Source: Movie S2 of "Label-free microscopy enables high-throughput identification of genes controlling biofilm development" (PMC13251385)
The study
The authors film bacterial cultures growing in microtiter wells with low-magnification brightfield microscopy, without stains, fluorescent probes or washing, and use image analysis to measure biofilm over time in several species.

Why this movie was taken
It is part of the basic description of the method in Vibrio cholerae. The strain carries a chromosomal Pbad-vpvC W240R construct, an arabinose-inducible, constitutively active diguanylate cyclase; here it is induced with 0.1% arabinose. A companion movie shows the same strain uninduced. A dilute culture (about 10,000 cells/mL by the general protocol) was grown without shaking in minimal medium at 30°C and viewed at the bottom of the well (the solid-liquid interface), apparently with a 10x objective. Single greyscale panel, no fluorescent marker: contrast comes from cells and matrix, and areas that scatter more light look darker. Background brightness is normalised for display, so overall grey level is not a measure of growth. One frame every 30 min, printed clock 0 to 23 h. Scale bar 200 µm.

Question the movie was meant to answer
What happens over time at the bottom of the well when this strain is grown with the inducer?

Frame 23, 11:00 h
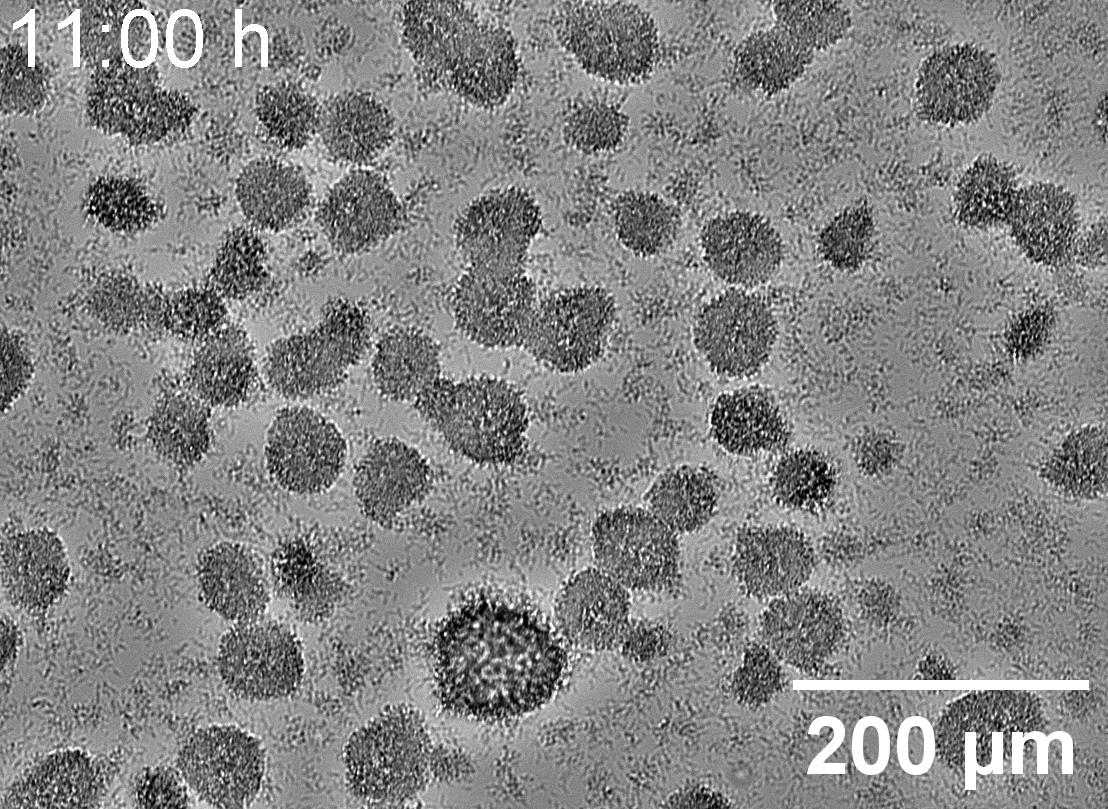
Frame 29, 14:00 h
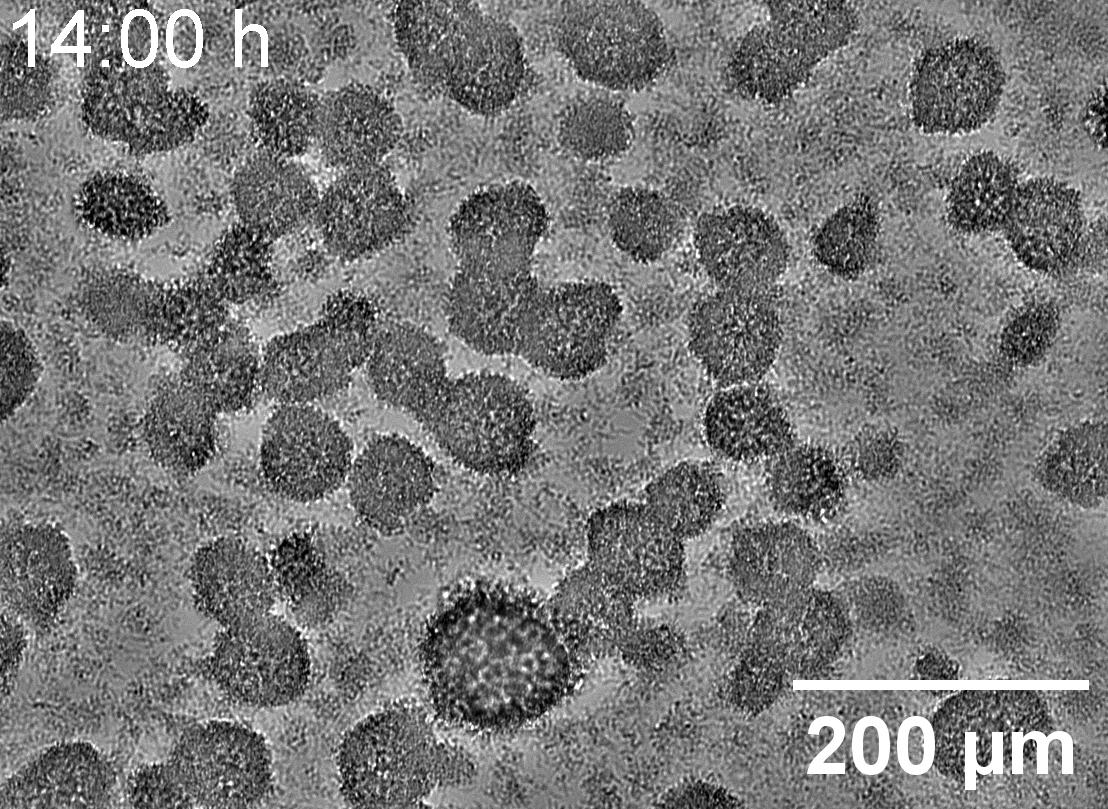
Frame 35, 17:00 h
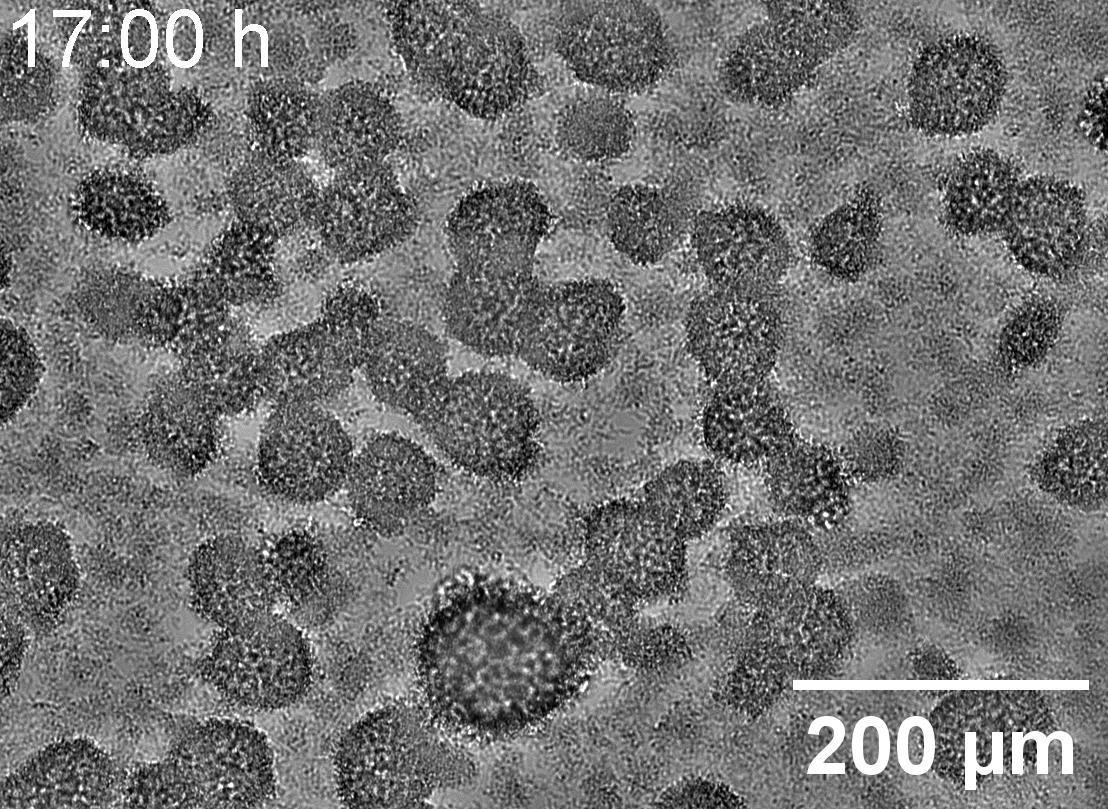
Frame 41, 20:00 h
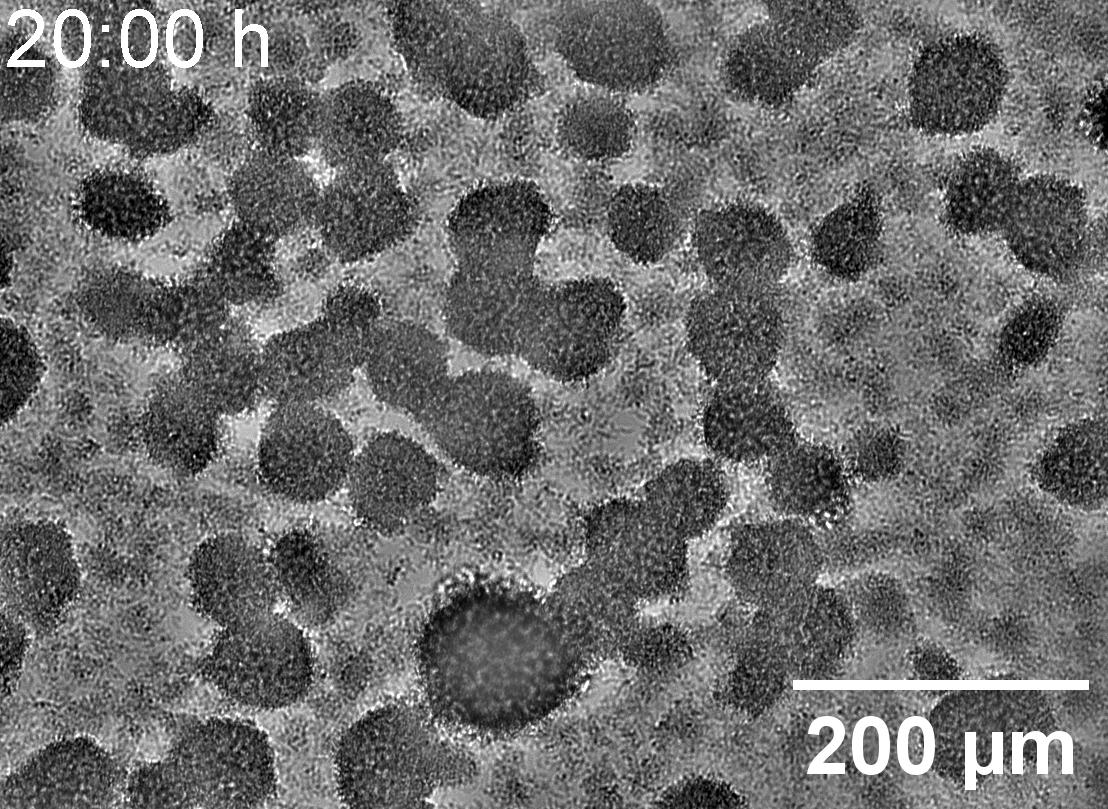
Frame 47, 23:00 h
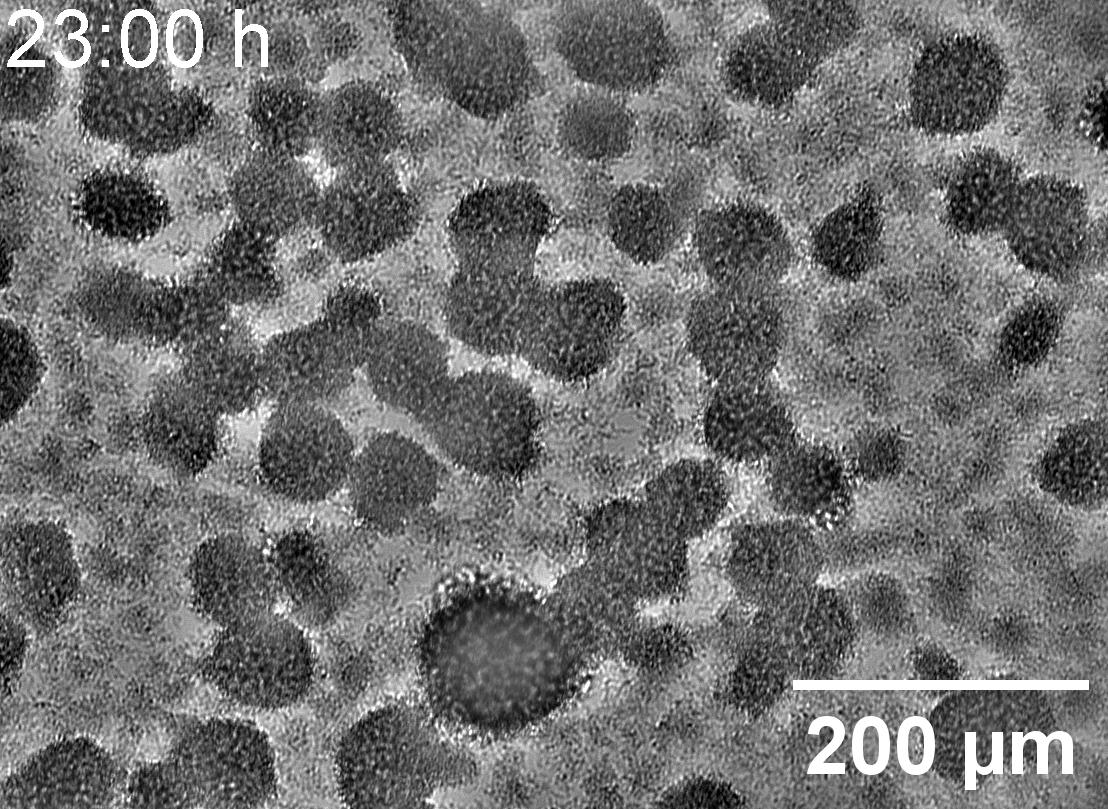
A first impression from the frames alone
Colony interiors lose their bright speckle and darken together, hours after spreading has nearly stopped. Seen: the bright mottling of the largest cluster is strong at 17:00-18:00, faint at 19:00 and almost gone by 19:30-20:00. Over the same window ordinary colonies become smoother and darker, and outlines hardly change. Isolated and crowded colonies change together and stay changed to 23:00. Inference: a shared trigger such as starvation or oxygen loss may change cell size, cell orientation, packing or matrix hydration without changing footprint. In other work V. cholerae cells in biofilm centres can stand vertically, and upright rods could produce bright spots, so the fade could mark loss of that order or extra layers above it. A focus drift limited to the tall parts remains possible.

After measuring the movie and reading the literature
Biofilm colonies turn opaque together without spreading
About 18 hours into growth, all 62 measured colony areas of the cholera bacterium in one film became darker, and most lost much of their internal speckle within about two hours, while their outlines and the positions of the fading spots stayed the same; the cause is not known.

Tests that would settle the cause (z-stack, colony height, raw pixels, a second induced well) cannot be run from these files, and the one comparable movie does not repeat the fade. What follows is one well-measured event in one field.

Between 18:00 and 20:30 colonies of the induced strain change appearance together. Contrast against the gaps rises by more than 5 grey levels in 62 of 62 segmented pieces, while the covered area stays at 0.42-0.44 of the field. Fine texture falls by more than 10% in 59 of 62, and 56 cross the midpoint at 19:00-19:30. The largest cluster loses about 58% of its speckle amplitude; 'almost gone' is too strong.

The speckle fades in place. From frame 36 to 42, 56 of 62 pieces keep their pattern (correlation above 0.9) with slope below 0.8; no gap patch of 177 fades. With frames 37 and 43 it is 48 of 62. This argues against cells tipping or repacking: moving cells should change the pattern, and bright and dark spots fall together. The same test detects real rearrangement, since in the dispersing uninduced movie correlation drops to 0.30 or less in 8 of 8 colonies.

The cluster's pattern was already settling: one-hour correlation rose from 0.86 at 13:00 to 0.97 by 17:30 and 0.99 from 18:30. I infer that growth or rearrangement had slowed. Cluster speckle was also falling irregularly earlier, so the event adds to a trend.

The simplest reading is increased light scattering by the colonies, inferred from darker interiors and a veiled but unchanged pattern. Interiors change more than edges, but colony size predicts the fade only weakly (r=-0.33). I cannot tell an optical change of cells or matrix from added upper layers. Focus is not excluded: the cluster resists a blur explanation, but in ordinary colonies moderate blur reproduces correlation and loss, and only the unchanged gaps speak against it. Display processing may add to the darkening because gaps brighten.

The source paper partly contains this. Fig 2B plots a step in optical biomass at about 15.5-17 h, then a plateau, 1-2.5 h earlier than here. The passages read mention only robust growth without dispersal. The Fig S2A focus test could not be viewed. Nine searches and passages from four related papers gave no report of a synchronous speckle fade in place. Nutrient, oxygen or acid triggers are guesses. Z-stacks with fresh medium added at 17 h would decide.

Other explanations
1. Cells tip, reorient or repack (first reader). For: the paper reports verticalised colonies. Against: moving cells should change the pattern; r>0.9 in 61 of 62. Bright and dark spots fall together. The same test does detect rearrangement: Movie S1 dispersal gives r<=0.30 in 8 of 8. As main cause about 0.05.

2. Focus shift, including one that matters only for tall parts. For: plates are moved by robot each time point; sharpness varies; frames 43 and 44 differ. Against: 0 of 177 gap patches fade; the loss is sustained. In the cluster, blur that mimics the SD loss (sigma 3) would give r 0.89 and gap SD 5.7, against 0.97 and 14-16. In ordinary colonies the test does not discriminate: sigma 1.5 gives r 0.96 and SD 12.2, close to the observed 0.957 and 11.6, so only the unchanged gaps speak there. Gaussian blur is not true brightfield defocus. About 0.12.

3. Display normalisation (local averaging, Methods). For: grey levels are processed, and gaps brighten as colonies darken. Against: nearby gap texture unchanged (ratio 0.98). Raw pixels unavailable. About 0.1.

4. Turbid culture above acting as a lamp diffuser. For: synchronous, keeps pattern, spares in-focus gap cells. Against: should make colonies less dark (inference). Dust-ring test uninformative. About 0.1.

5. Refractive-index matching. For: lowers texture in place. Against: should lighten colonies; 62 of 62 gain contrast. About 0.03.

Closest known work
Nearest: PMC13251385 (opened), same strain, with the late step in optical biomass in Fig 2B. Left as new: the fade of speckle in place and its synchrony across colonies.
PMC7768729 (passages opened): brightfield biofilm life cycle and non-dispersing mutants; no late opacity change in the passages read.
PMC6872173 (passages opened): original brightfield attenuation assay; growth, peak, dispersal; same measure, no texture.
PMC11695861 (passages opened): ageing biofilms change cell-matrix interactions and cells aggregate; here the pattern stays fixed under forced diguanylate cyclase expression.
PMC5569112 (passages opened): matrix osmotic swelling; submerged rugose (vpvC W240R) biofilms barely change size under osmotic shock; no comparable optical change in the passages read.
PMC9241822, PMC7298701, PMC10623326 (titles/abstracts only): starved V. cholerae shape, stationary-phase E. coli cytoplasm, speckle decorrelation in growing colonies. Leads only.

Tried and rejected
Movie S1 as a repeat of the fade: rejected, pattern lost in 8 of 8 colonies. Clipping and image shift: no cause found. First big-cluster mask: misplaced, redone. Dust rings as a probe of the lamp: hidden by growth, uninformative. Matching the fade to frame-to-frame jitter: weak, mixed sign (-0.44 to 0.22), neither supports nor excludes focus. Colony size versus fade: r=-0.33, and darkness versus fade 0.11, not evidence for height. Selective loss of bright points: rejected, bright 158 to 109 and dark 163 to 91 per 10,000 px, frames 36 to 42. Movie S3 as control: not comparable.

